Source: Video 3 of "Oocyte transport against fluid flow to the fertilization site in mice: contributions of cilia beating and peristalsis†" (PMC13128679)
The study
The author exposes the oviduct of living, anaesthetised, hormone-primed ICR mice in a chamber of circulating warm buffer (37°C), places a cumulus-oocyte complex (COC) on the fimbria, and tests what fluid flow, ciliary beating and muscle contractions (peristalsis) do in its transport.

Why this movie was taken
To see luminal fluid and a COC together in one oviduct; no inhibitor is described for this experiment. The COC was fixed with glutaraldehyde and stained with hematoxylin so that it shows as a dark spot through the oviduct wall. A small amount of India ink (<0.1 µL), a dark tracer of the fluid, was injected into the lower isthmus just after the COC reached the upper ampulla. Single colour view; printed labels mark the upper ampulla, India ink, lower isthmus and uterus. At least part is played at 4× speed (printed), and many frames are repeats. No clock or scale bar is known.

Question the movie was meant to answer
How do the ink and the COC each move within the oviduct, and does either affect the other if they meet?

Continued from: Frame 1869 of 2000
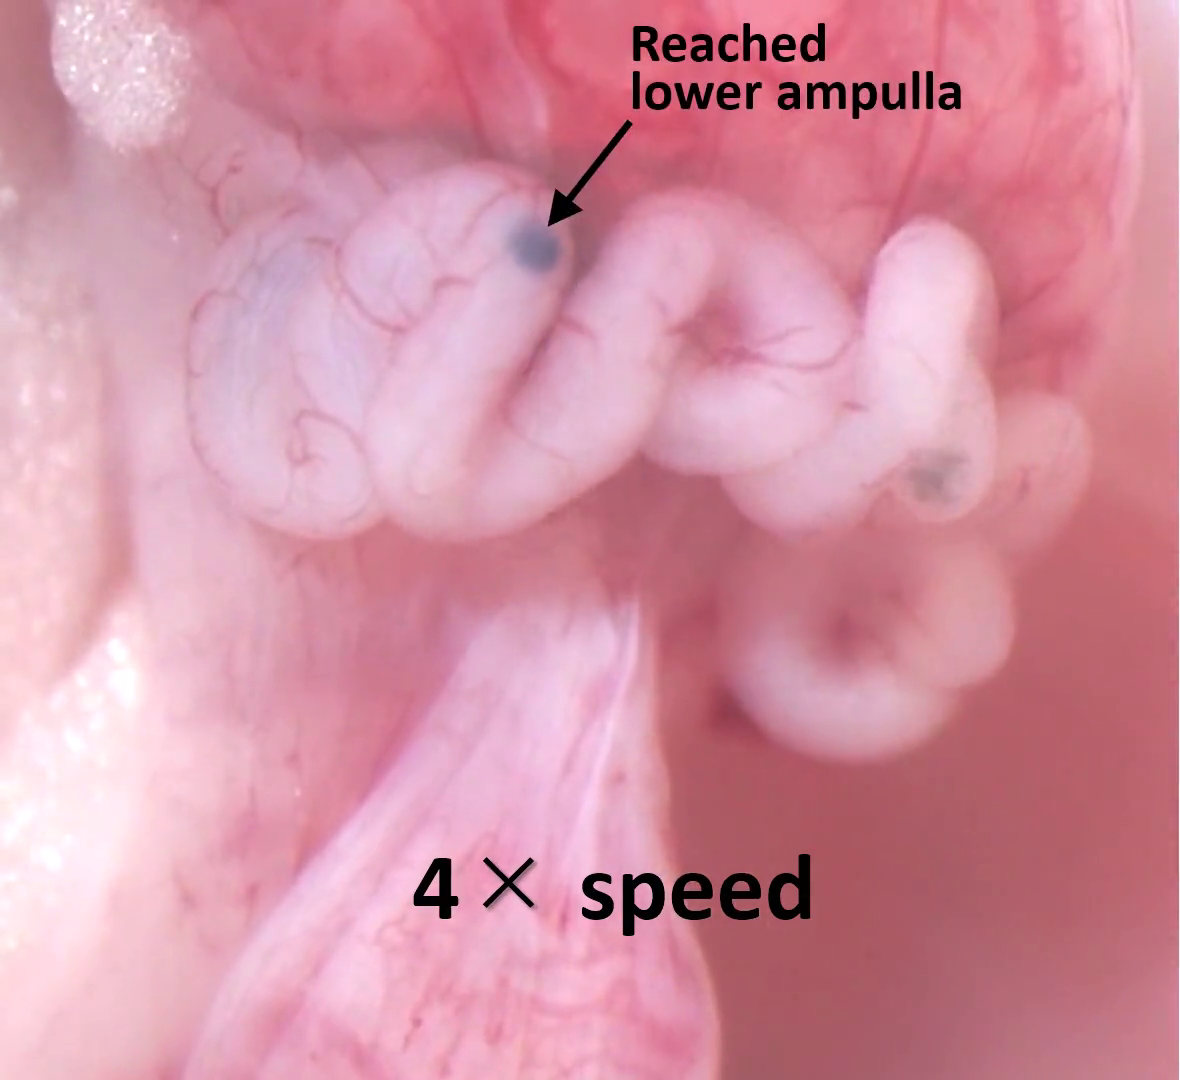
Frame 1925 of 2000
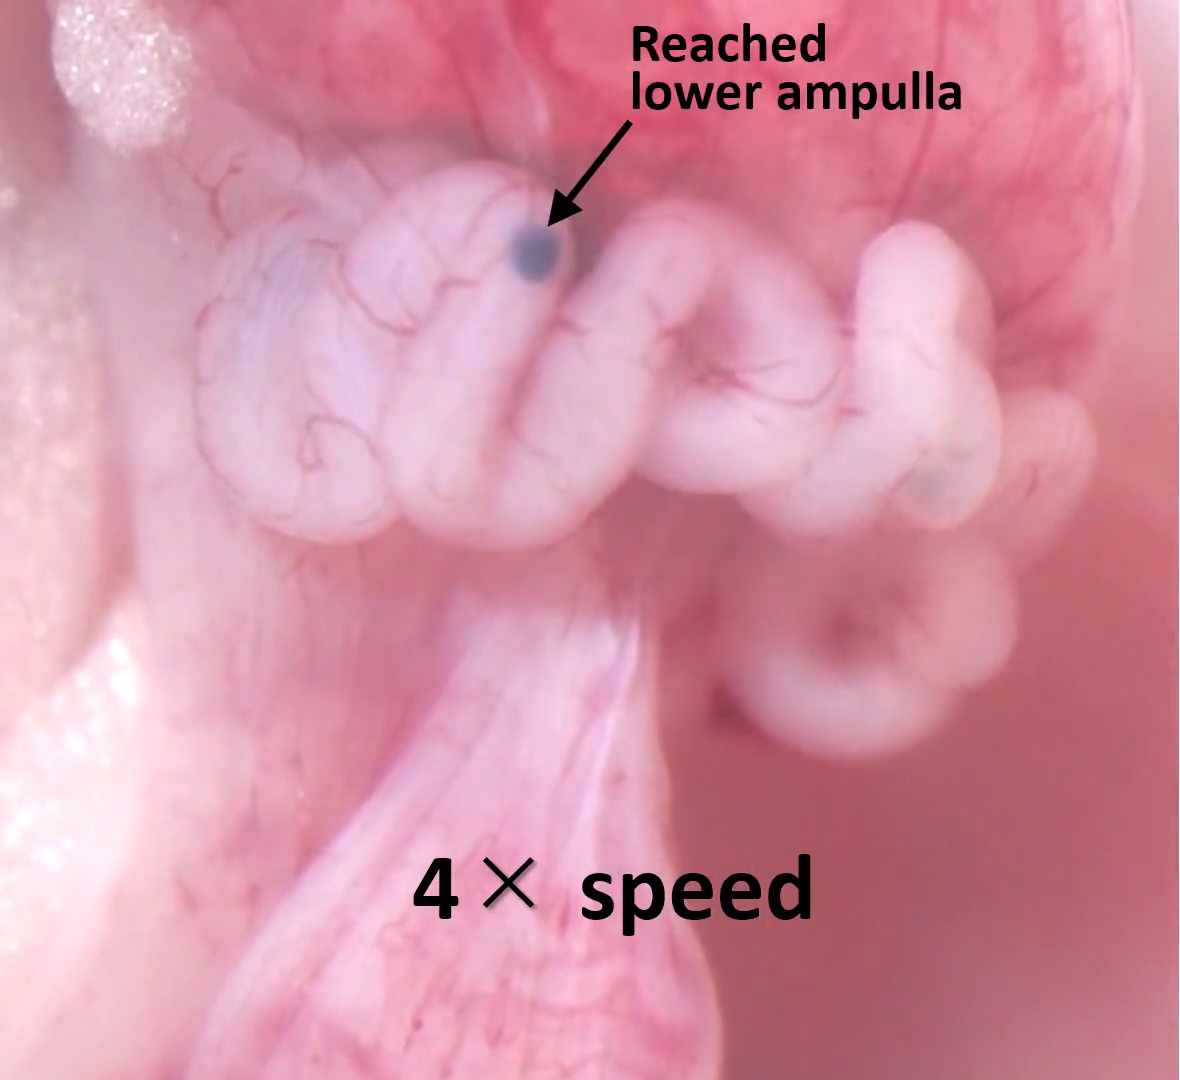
The oviduct now holds the COC in the lower ampulla while both isthmus and ampulla keep contracting. The complex makes small excursions toward the crest of the turn and back, largely with its deforming limb, and ends near its starting place. It therefore makes no clear net advance, although the cumulus probably still grips the ciliated folds. Midway, the outermost coil clears from its lower part and its ink gathers at the ovarian end, another ovaryward wash that the COC does not follow. Because the complex was fixed, its earlier transport must have come from the oviduct, most likely its cilia; fixation could, however, alter how firmly the matrix sticks.

The isthmic rounded bend empties, regains faint ink, clears again, then fills strongly along the upright coil's border and in its lower end before paling. Circular muscle is probably still moving the remaining fluid between neighbouring segments. The central loop stays clear, so these contractions deliver no visible ink to the COC and do not visibly drive it back toward the ovary. Faint residue lingers among the outer ampullary folds.

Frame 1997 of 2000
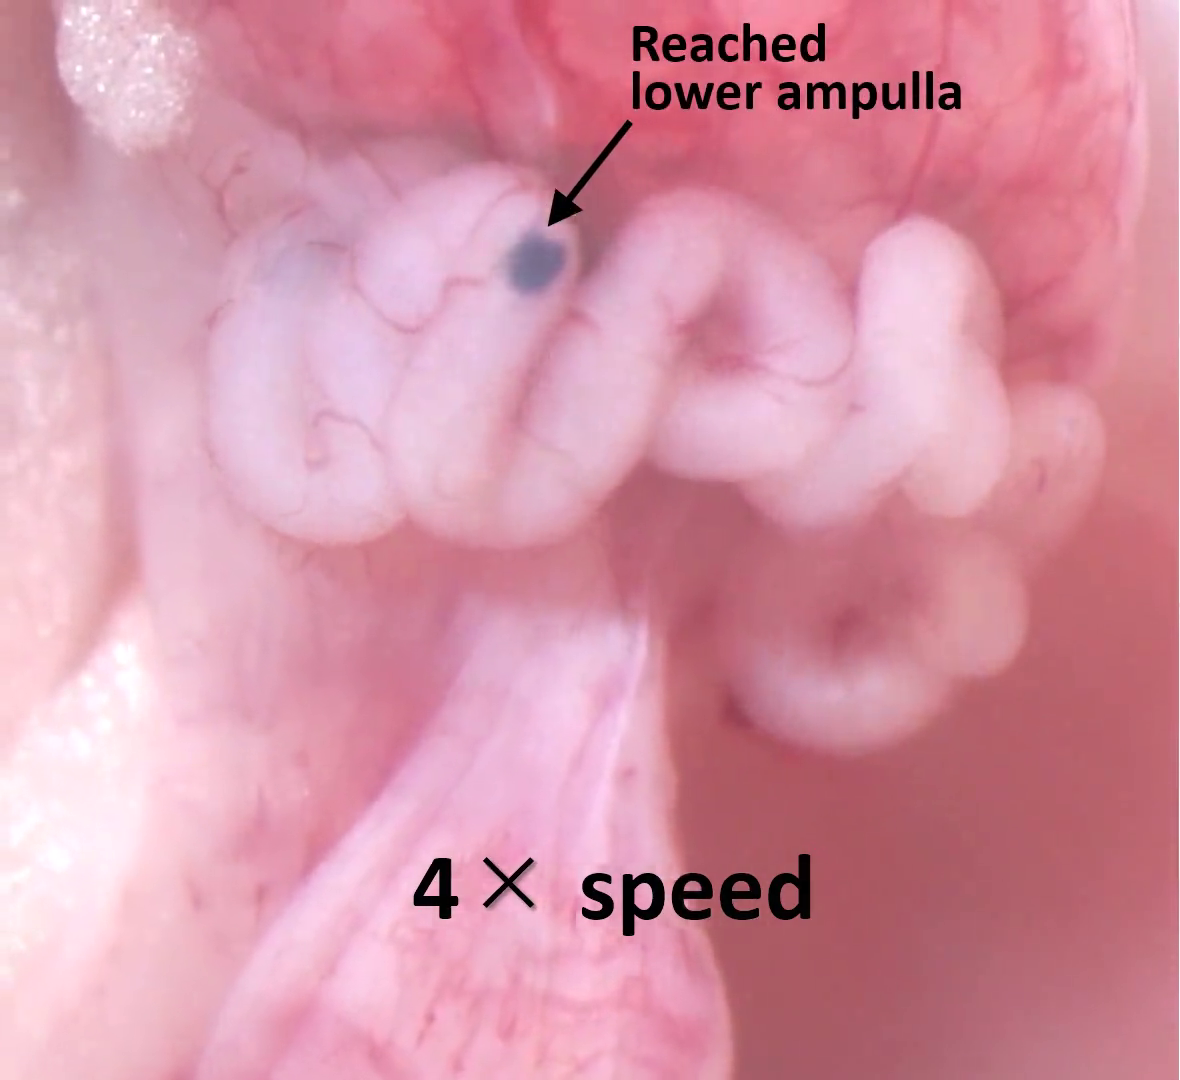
The ampulla contracts once more, moving residual fluid toward the ovary while the COC stays in the lower ampulla. Late in the interval the outermost coil slims and its lower part loses its lengthwise ink streaks, leaving grey at the ovarian end. This repeats the earlier clearing and fits circular-muscle contraction. The COC does not follow: relative to nearby vessels it ends level with, or very slightly uterus-ward of, its starting place, too little to call transport.

In the isthmus, the rounded bend fills and clears twice. The second time, ink enters along the upright coil's border, runs down, gathers briefly as a star at the lower end and vanishes. The central loop stays clear, so this is local shuttling.

Overall, successive ink portions passed the COC without carrying it, and the COC moved the opposite way with no visible ink push. Peristaltic pumping of fluid and ciliary traction on the cumulus best explain this, although cilia were never resolved and no inhibitor separates the two here.

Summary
The mouse oviduct moved fluid and egg in opposite net directions through the same lumen. The isthmus sent two main ink portions ovaryward through the central loop (frames 257–349 and 577–617), with fainter ones near 481–493 and 689–697; segments filled ahead and cleared behind, as expected of peristalsis. The first portion reached the COC by 553 and had passed it by 625, when ink patches appeared beside the ovary; the second followed around 665–765. The isthmus then mostly shuttled ink locally, while the ampulla repeated weaker ovaryward washes, through to the end.

The COC crept the other way. Relative to surface vessels it advanced gradually from about frame 600, clearly by 865, reached the turn by 1189–1277, crossed it at 1393–1545, and entered the lower ampulla by 1841. It then barely moved. Ciliary traction on the cumulus, whose grip probably yields gradually, best explains this, although cilia were not resolved.

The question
The movie answers the direction question clearly: ink travelled from isthmus to ovary (frames 257–625), while the COC went from upper to lower ampulla (compare 625, 1029, 1393 and 1997). The effect of one on the other is only partly answered. They met around 553; by 625 the ink had passed and the COC had not been swept ovaryward, so the flow did not overcome its hold. The COC did not visibly block the fluid, since ink went beyond it. Ink could still have slowed the COC, or the COC the ink, because there is no ink-free or COC-free comparison. This movie alone does not prove separate drivers, but the study's companion movies agree: a COC still advanced through the coils in the absence of peristalsis, and stayed put in the absence of ciliary beating. In other mouse work, ciliated ampullary epithelium moved beads away from the ovary, and injected dye was divided into boluses that moved toward the ampulla; blocking contractions reportedly did not lower the fluid flow rate, so secretion may supply part of the net push [PMC7902839].

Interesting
First, the isthmus changed from delivering boluses to shuttling (from about 709), yet its rhythm held: its rounded bend filled about every 98 frames before the speed change and every 25 after it, as expected at 4×. The pacemaker therefore did not fail. Contraction waves may have stopped spreading, or ink-free fluid may have hidden further delivery. Repeat injections with wall-diameter tracking and smooth-muscle calcium imaging would separate these.

Second, ink collected between the coils and ovary (625, 1029, with another pulse near 1277). Isthmic fluid may normally leave through the infundibulum; other work reports that it drains on through a hole in the ovarian bursa [PMC7902839]. It could carry secretions or signals past the ovarian surface. The outflow is likely, but the opening was not seen and leakage is possible. Ligating the infundibulum, or tracing fluid without pressure injection, would test it.

Third, some of the COC's larger steps toward the uterus (near 1161–1209, 1505–1545 and 1825–1841) coincided with ampullary contractions that washed ink ovaryward. Contractions may help by reshaping the folds or loosening the cumulus, while cilia set the direction. I am confident of the movement, less so of this link. Vessel-referenced tracking of fresh and fixed COCs and cumulus-free beads, with muscle relaxed or cilia impaired, would help.

